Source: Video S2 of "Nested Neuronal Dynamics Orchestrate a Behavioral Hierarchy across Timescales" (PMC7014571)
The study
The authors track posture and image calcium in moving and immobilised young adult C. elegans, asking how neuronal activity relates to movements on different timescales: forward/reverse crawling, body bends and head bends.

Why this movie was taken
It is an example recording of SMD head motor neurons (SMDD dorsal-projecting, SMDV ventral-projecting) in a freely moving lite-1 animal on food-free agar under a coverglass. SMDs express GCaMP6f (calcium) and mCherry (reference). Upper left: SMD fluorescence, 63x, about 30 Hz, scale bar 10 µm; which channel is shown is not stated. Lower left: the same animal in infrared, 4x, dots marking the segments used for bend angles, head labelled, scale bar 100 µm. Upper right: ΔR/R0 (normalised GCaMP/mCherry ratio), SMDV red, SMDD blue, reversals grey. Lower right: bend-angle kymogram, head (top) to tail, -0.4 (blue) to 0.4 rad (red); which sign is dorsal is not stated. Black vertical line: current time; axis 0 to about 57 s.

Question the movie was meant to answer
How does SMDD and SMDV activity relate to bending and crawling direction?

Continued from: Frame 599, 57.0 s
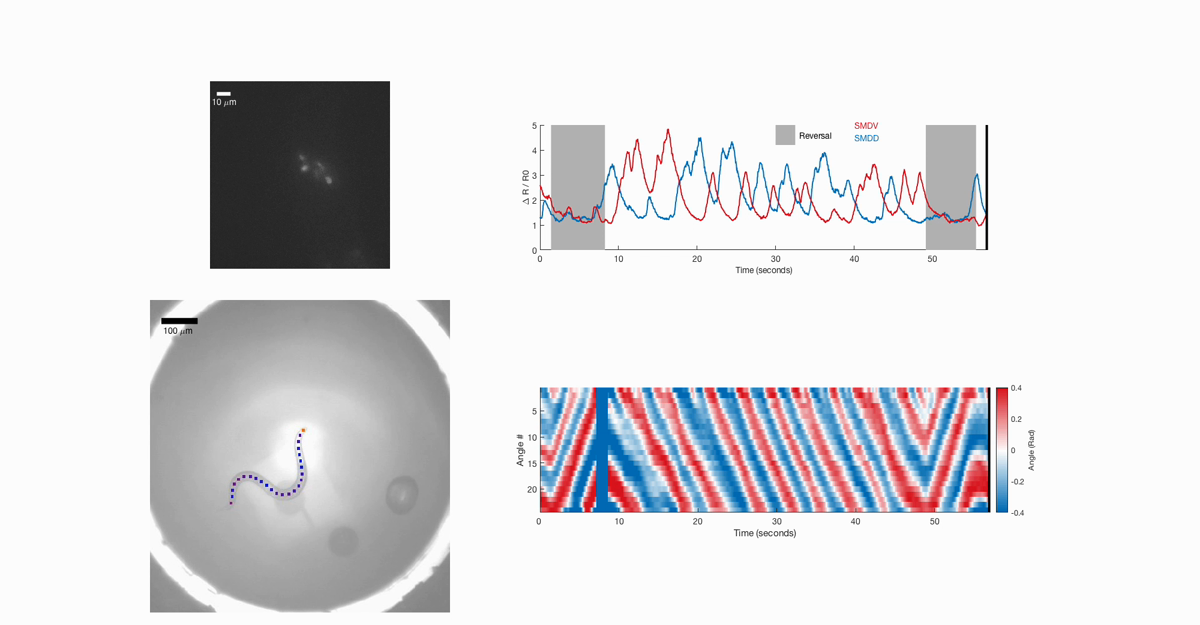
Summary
SMDD and SMDV are opposing cholinergic head motor neurons, and in this animal their calcium changes with both head bending and locomotor state. Times follow the plot clock. During the first reversal (about 1.4-8.2 s), both classes stay mostly low while body bends travel headward. SMDD begins rising near 7 s as the backward wave slows, and SMDV follows as forward crawling resumes. Over the long forward run (about 8.2-49.2 s), the two classes alternate as the head swings from side to side and body bends travel tailward. Same-class peaks are about 3.5-4 s apart in the regular middle stretch. SMD calcium keeps time with the neck bend, and the head tip leads it by roughly half a second. Quick head casts of the tip within one longer bend come with notches in the active class. A slower bias favours SMDV from about 10 to 17 s, SMDD until about 40 s, then SMDV again, and the animal's path turns with it. In the second reversal (about 49.2-55.5 s), both classes fall quiet until SMDD rises near 54 s, and alternation begins again at the end. Opposing drive, mutual inhibition and neck feedback could all contribute to the alternation; other motor neurons probably power the reversal waves.

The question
The movie answers partly. The link with bending is clear during forward crawling: SMDD and SMDV calcium alternate, with the head bent to opposite sides in their respective phases (19.6, 25.2, 28.0 and 32.6 s frames). The SMDD-associated side is the side of the labelled SMDV soma, which lies dorsally in published anatomy (PMC6010301), so SMDD probably accompanies dorsal and SMDV ventral bends, as in that study. The link with direction is also visible: in mid-reversal both ratios average about 1.3, against more than 2 in the forward run, although head and body still bend (5.7 and 52.6 s), so bending alone does not explain SMD activity. SMDD returns before each reversal is scored as over (10.7 and 55.5 s), so scored direction does not fully explain it either. The evidence is one animal with two reversals, and correlation cannot show whether SMDs cause, follow or share input with bending.

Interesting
1. SMDD rises alone about a second before both reversals are scored as over, while the backward wave is slowing. This could mark preparation for a dorsal turn, or release from the reversal state with a dorsal preference. I am confident of the timing but unsure of the preference, with only two exits. Many reversals could be recorded with AVA and SMD imaged together, and SMDD silenced just before exit.

2. Dominance shifts slowly between classes beneath the faster rhythm, and turning follows it by about 2 s. The body axis rotates about 180° toward the SMDD-associated side between 18 and 42 s, and about 15-20° the other way in the SMDV-dominated stretches before and after. This could be a steering signal, in line with the circling seen after SMDD or SMDV ablation (PMC6010301). I am confident of the correlation here, less of cause. Path curvature could be compared with the SMDD-SMDV difference across animals, then one class briefly activated or silenced.

3. A fall in one class need not activate its partner. Brief notches near 12, 19, 33 and 41 s, and SMDV's large fall near 47 s, accompany head casts with no pulse in the other class, and SMDD's fall near 37 s brings only a small SMDV rise during a full head swing. Simple release from inhibition is therefore probably insufficient, and other head motor neurons probably help move the tip, though slow GCaMP limits timing. Voltage imaging, recording RMD with SMD, silencing one class while recording the other, and TRPC mutants could separate inhibition, shared drive and neck feedback.

